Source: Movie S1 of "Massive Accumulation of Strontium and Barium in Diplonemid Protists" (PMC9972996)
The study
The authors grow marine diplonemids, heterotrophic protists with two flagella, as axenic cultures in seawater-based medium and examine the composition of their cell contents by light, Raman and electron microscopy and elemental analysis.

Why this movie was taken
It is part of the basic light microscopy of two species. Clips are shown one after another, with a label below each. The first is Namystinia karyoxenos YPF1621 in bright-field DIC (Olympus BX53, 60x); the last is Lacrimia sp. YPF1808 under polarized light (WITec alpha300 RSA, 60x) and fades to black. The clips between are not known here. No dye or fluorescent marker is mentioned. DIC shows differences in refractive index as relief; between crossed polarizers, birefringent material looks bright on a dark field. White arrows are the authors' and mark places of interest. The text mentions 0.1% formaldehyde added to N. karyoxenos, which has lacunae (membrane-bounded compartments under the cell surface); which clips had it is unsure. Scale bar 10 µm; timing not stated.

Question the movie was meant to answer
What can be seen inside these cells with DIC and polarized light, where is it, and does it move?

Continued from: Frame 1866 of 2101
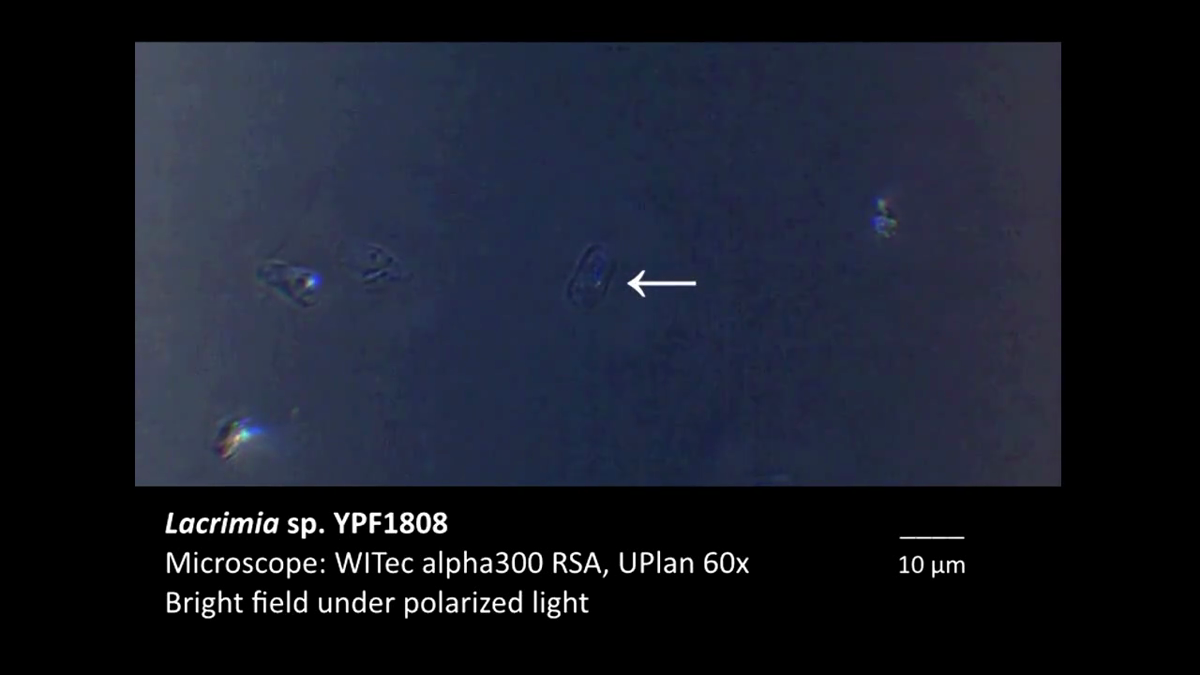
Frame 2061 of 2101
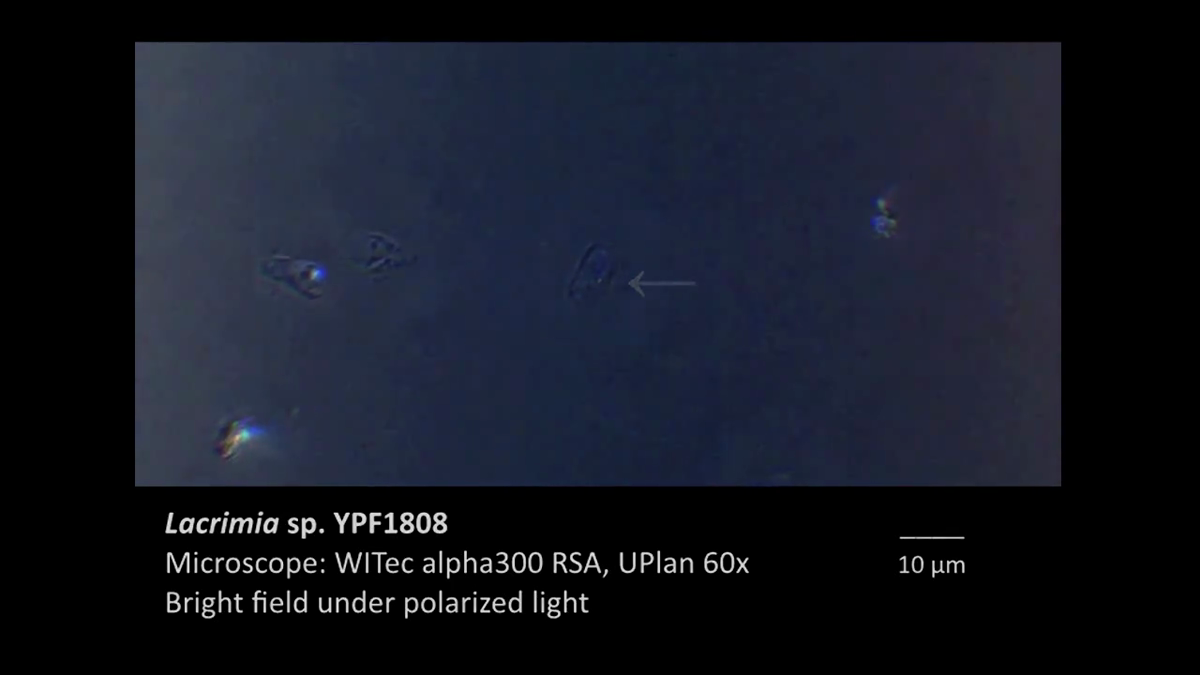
The teardrop *Lacrimia* cell keeps its probable crystal lit in the broad end. The cell and its neighbour first shift about 1 µm one way, then back together by about 2.5 µm, and settle, while the bright objects elsewhere stay fixed. This shared reversal fits slow, changing flow better than swimming. The crystal travels with its cell and never extinguishes, so it is probably held in place or too large to tumble quickly. The neighbour's inclusions stay dark again, as isotropic reserves would.

The arrowed speck in the central oval cell persists beside the outlined compartment. It recovers to about twice its brightness at the start, then fades slowly with smaller flickers and no clear path. The large reversals seen before do not recur, so slow turning in fluid remains plausible, but settling or a slight change in depth could also explain the decline. The dimming at the end is the clip starting to fade out. In the teardrop and oval cells, birefringent bodies are few and localised, unlike the cluster of twinkling points in *Namystinia*; polarization leaves their composition open.

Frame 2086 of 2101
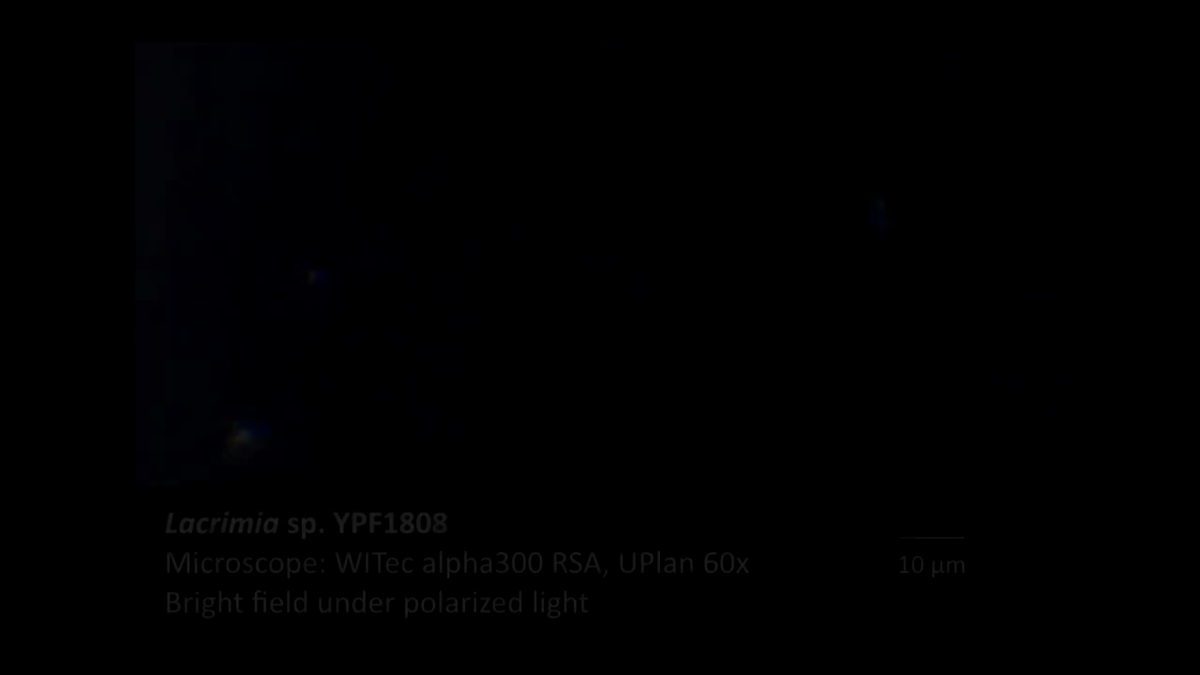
The *Lacrimia* cells hold their positions and shapes for as long as they can be followed, and nothing changes inside them; the loss of signal is the closing fade, since the label dims with the cells. The teardrop's probable crystal is still faintly detectable in the broad end after the cell outlines vanish, because it sends far more light through the polarizers than the rest of the cell does. The arrowed speck in the central oval cell is lost earlier, as expected for such a weak source, so its disappearance says nothing about turning or extinction.

Any contrast between few bodies in *Lacrimia* and a cluster in *Namystinia* rests on a handful of cells, and the compact *Lacrimia* cell, if it is one, shone in several places. Both species probably contain localised crystals. Movement of a whole group of particles inside a still cell is clear only in *Namystinia*; in *Lacrimia* the oval cell's speck twinkled and the teardrop's crystal moved only with its cell. Polarized light leaves their chemistry open, which is where Raman analysis would help.

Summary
Diplonemids are flexible flagellates that keep reserves and other inclusions in membrane-bounded compartments. Real timing is not stated, so times are frame numbers.

In DIC (1–501), live *Namystinia* cells beat their flagella, turn and contract repeatedly; one glides along an interface. In a rounded cell, fine granules swarm within pockets under the surface while the interior stays still. *Lacrimia* (506–686) spins through more than three turns while its contents stay sorted, with needle-like lines and a small glint at the broad end.

A still, rounded *Namystinia* cell (736–861) holds large, fixed dense bodies and a flank pocket of jiggling fine granules. Under polarized light (from 891), that flank lights up with points that twinkle until the clip fades (1156–1406), while the large bodies stay mostly dark.

*Lacrimia* (1456–2086) holds a steady birefringent body in the teardrop's broad end and a fainter, flickering speck in the central oval cell. Two cells drift together, probably with slow flow.

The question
Largely answered for *Namystinia*. DIC and bright field show fine granules in pockets near the surface, perhaps lacunae, and these granules jiggle independently of the cell (1–501, 736–861). Polarized light shows birefringent points in the same kind of pocket (891–1406), so the moving granules are probably small crystals tumbling in fluid. Single paths were not followed.

In *Lacrimia*, birefringent bodies sit in the teardrop's broad end and beside the oval cell's compartment (1601–2061). The oval's speck reverses in brightness several times (to 1866), consistent with turning; the teardrop's crystal moves only with its cell. This movie cannot identify the material, but the study's electron microscopy movie of the same *Lacrimia* strain labels celestite crystals near the rear, beside the posterior vacuole, and other work on the strain reports celestite, organic and needle-like crystals (PMC10653844). Which of these shines here is unknown.

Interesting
1. Strong refraction and birefringence separate: the large bodies in *Namystinia* (861–1156) and the dense inclusions in one *Lacrimia* cell (1601–2061) stay mostly dark while smaller material shines. The dark bodies may be lipid reserves. The optical difference is fairly certain; the identity is a guess. Rotate the polarizers, map single cells by Raman and stain for lipid.

2. Crystals may be held differently: many jiggling and twinkling points in *Namystinia* pockets (437–501, 741–861, 1156–1406), one steady body in the *Lacrimia* teardrop (1601–2061). Compartment fluidity, crystal size or attachment could explain this. The movement is clear, but the comparison rests on few cells and possible formaldehyde treatment. Track particles at high speed in untreated cells and compare crystal sizes and membranes by electron microscopy.

3. A gliding *Namystinia* cell keeps its rod shape, its long flagellum lying along its flank and trailing behind (351–501). The interface might help it glide or hold it near food. The movement is clear; its function is a guess. Image flagellar beating at high speed, and compare speed and feeding at glass, air and open medium.

